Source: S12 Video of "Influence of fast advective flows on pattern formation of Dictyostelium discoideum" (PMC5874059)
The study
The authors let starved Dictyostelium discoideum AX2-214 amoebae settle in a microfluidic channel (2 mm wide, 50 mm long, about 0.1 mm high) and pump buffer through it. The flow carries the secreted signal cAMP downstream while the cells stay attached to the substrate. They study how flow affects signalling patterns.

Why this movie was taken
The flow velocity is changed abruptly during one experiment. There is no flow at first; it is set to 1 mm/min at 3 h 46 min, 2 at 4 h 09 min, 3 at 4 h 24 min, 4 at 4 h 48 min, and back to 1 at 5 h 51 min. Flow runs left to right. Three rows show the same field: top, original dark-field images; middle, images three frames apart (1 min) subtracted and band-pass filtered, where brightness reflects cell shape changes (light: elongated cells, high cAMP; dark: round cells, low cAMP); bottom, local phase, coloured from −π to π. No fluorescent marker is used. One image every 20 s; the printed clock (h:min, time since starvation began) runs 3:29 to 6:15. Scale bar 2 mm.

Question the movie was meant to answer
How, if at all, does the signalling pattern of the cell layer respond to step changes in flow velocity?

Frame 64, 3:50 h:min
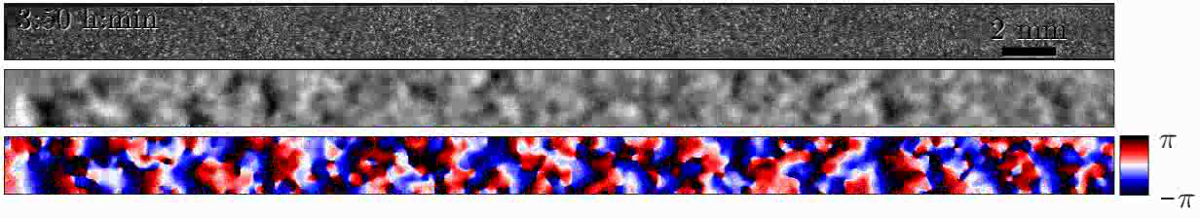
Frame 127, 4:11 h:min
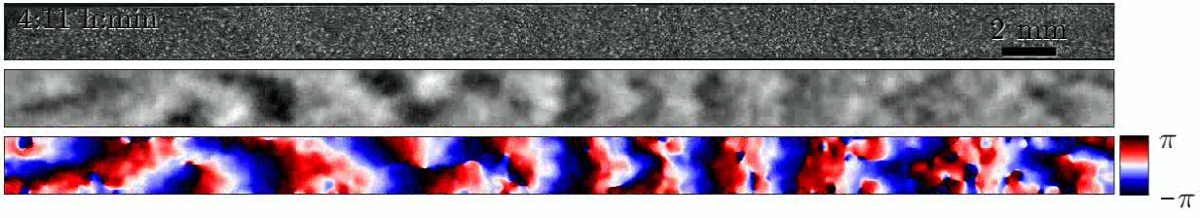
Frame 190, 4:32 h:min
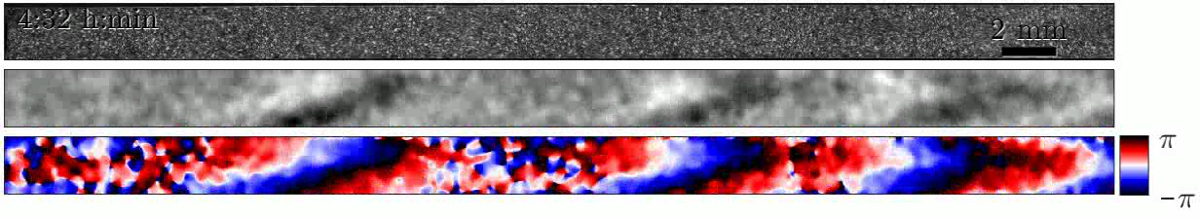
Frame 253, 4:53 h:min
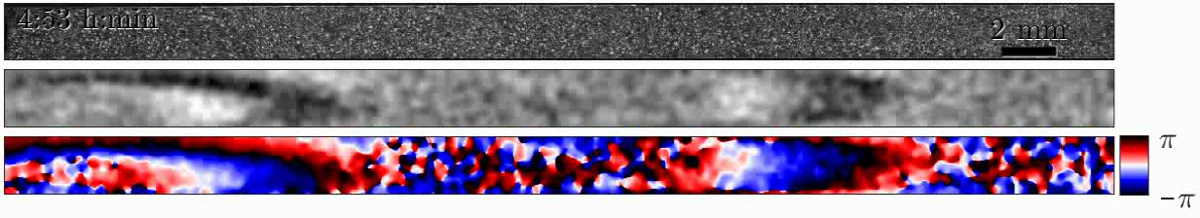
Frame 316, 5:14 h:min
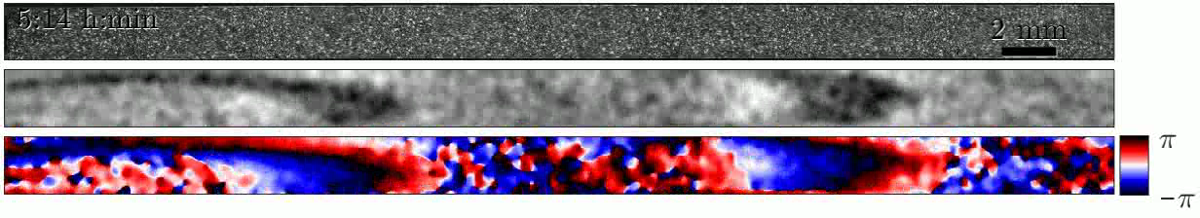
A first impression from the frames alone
Downstream cells follow a sudden fast train one-to-one, with no dropped or alternating wave. Fronts about 7 mm apart already in the channel are sped up together, so downstream cells meet one every 2-3 minutes. At 4:26 and 4:30 the fronts look at least as strong as at 4:21, and none is skipped. In other work relay responses weaken at intervals below 3 minutes [PMC4938087]. Either shape change follows faster than cAMP relay recovers, or flow delivers upstream cAMP strongly enough that downstream cells can respond without relaying fully.

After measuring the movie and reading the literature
Amoebae follow a suddenly sped-up wave train
In one channel, when buffer flow over signalling amoebae was stepped from 2 to 3 mm/min, five waves already present (three gaps of 2.1-3.0 minutes and one of about 3.1) all passed the downstream cells with none skipped, but the brightness swing was about 15-30% smaller than for later, slower waves, and a faint strong-weak alternation cannot be excluded.

What cannot be tested comes first: the movie shows cell shape, not cAMP, so it cannot say whether these cells relayed; and there is one step in one channel.

Starved Dictyostelium cells pass cAMP waves along the channel, and each wave changes cell shape and so dark-field brightness. At the 4:24 step the fronts already present speed up together within a few frames, from 1.25-1.44 to 2.5-2.95 mm/min. Spacing stays at about 6-8 mm, so the interval at a fixed site collapses: three gaps have medians of 2.35, 2.31 and 2.61 min, a fourth 3.06, and the fifth is back to 4.56.

No wave is dropped. All five waves run unbroken to the outlet; 226 of 226 passages at downstream sites are detected at 3 noise sd and 223 at 5 sd, with 10 unmatched peaks at the lower threshold and none at the higher. Steady-flow S2 and S3 have medians of 5.3-6.3 min.

Strength is where the first reading goes too far. The displayed row subtracts images a minute apart, which flatters fast waves. In the original brightness waves 1-4 swing 68-82% as much as later ones; wave 5, at 4.6 min, is also low (85%), so part of this is a rise with time. One wave fades with distance, 5.5 to 3.2. At 26-35 mm waves 2 and 4 are low by 12-22%, a hint of alternation; it is absent from the filtered row and no larger than the scatter of slow waves. Alternation is neither shown nor excluded.

The paper gives the kinematics: wavelength fixed, speed up, period 'to 4 min', and its Fig 13 already plots the unbroken packed bands. Four minutes fits only near 11 mm. The paper does not raise recovery time, and its simulation lengthens the interval at this step.

Is it surprising? Relay is said to weaken below 3 min, and another study puts the shortest firing period at about 3.3 min. But late aggregates run at 2-3 min, and light-driven 2-min cycles give cAMP oscillations. A weakened response to every wave fits those reports. My rough relay model gave uneven pulses and lost them within millimetres without relay, but it is untuned; slow passive carriage remains possible.

So: five of five waves answered at 2.1-3.1 min, with reduced swing. Relay is untested.

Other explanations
1) Relay continues at 2.1-3.1 min. For: w3 and w4 cross over 10 mm with little loss; in my untuned 1-D Martiel-Goldbeter run, relay off beyond 22 mm abolished pulses by 25-30 mm. Against: relay reported to weaken below 3 min, minimum firing period about 3.3-3.4 min; w2 fades with distance; the same run gave mostly 2.7-4 min intervals and strongly uneven heights. About 40%.
2) Largely passive delivery. For: wave speed near flow speed; Taylor spreading only about 0.65 mm over 5 min (own estimate); flow may dilute phosphodiesterase. Against: cAMP would have to last minutes, unlike the model's ke of 3.5-9.5 per min. About 35%; a mixture takes the rest.
3) Partial block with shallow alternation (w2, w4 low in raw brightness at 26-35 mm). Against: absent from the filtered row, not seen for w2 upstream, no larger than scatter among slow waves. About 20%; compatible with 1 or 2.
4) Phase waves. Against: a flow step would not speed them up; S10 fronts fall to 0.37 mm/min when flow stops. Below 5%.
5) Display artefact. The one-minute differencing makes fast waves look strongest in the middle row; it explains the reader's 'at least as strong', not the timing, present in the raw row.
6) Flow below nominal 2 mm/min before the step: plausible from speeds of 1.1-1.6 mm/min; changes the size of compression only.

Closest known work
Nearest: PMC5874059 (source, opened): same data and same kinematic explanation; quotes 4 min. Left as new: the shorter measured intervals, the wave-by-wave amplitude, and the bearing on recovery time.
PMC4938087 (opened): relay holds at 5 min stimuli and weakens below 3 min, citing earlier work; cAMP reporter, no flow.
PMC6478855 (opened): wave period falls from 8 to 2-3 min late in aggregation; FRET intervals down to about 1 min in a mutant. Same range, later stage.
PMC10027319 (opened): minimum firing period about 3.3-3.4 min; waves slow as period shortens, here they speed up because flow drives them.
PMC11829771 (opened): light-driven 2-min cycles give consistent cAMP oscillations; GtaC fails at 2 min and answers about every second cycle at 3 min. Driven by mPAC, not by natural waves.
Searches found no flow-compressed train tested for skipping.

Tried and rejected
Repeated frames: none. Local pixel-sd of the raw row: no usable signal. Filtered amplitude as strength: rejected, differencing favours fast waves (gain about 1.98 at 2.2 min against 1.18 at 5 min for a sine; inference). My earlier wording 'no alternation': withdrawn after the alternation index was run. S13 as matched model: rejected, its interval lengthens at the step. My 1-D model: untuned, homogeneous, inlet-forced; a guide, not a test. Step down to 1 mm/min: waves already fading. Not possible here: cAMP imaging, mutant test, replicate step.

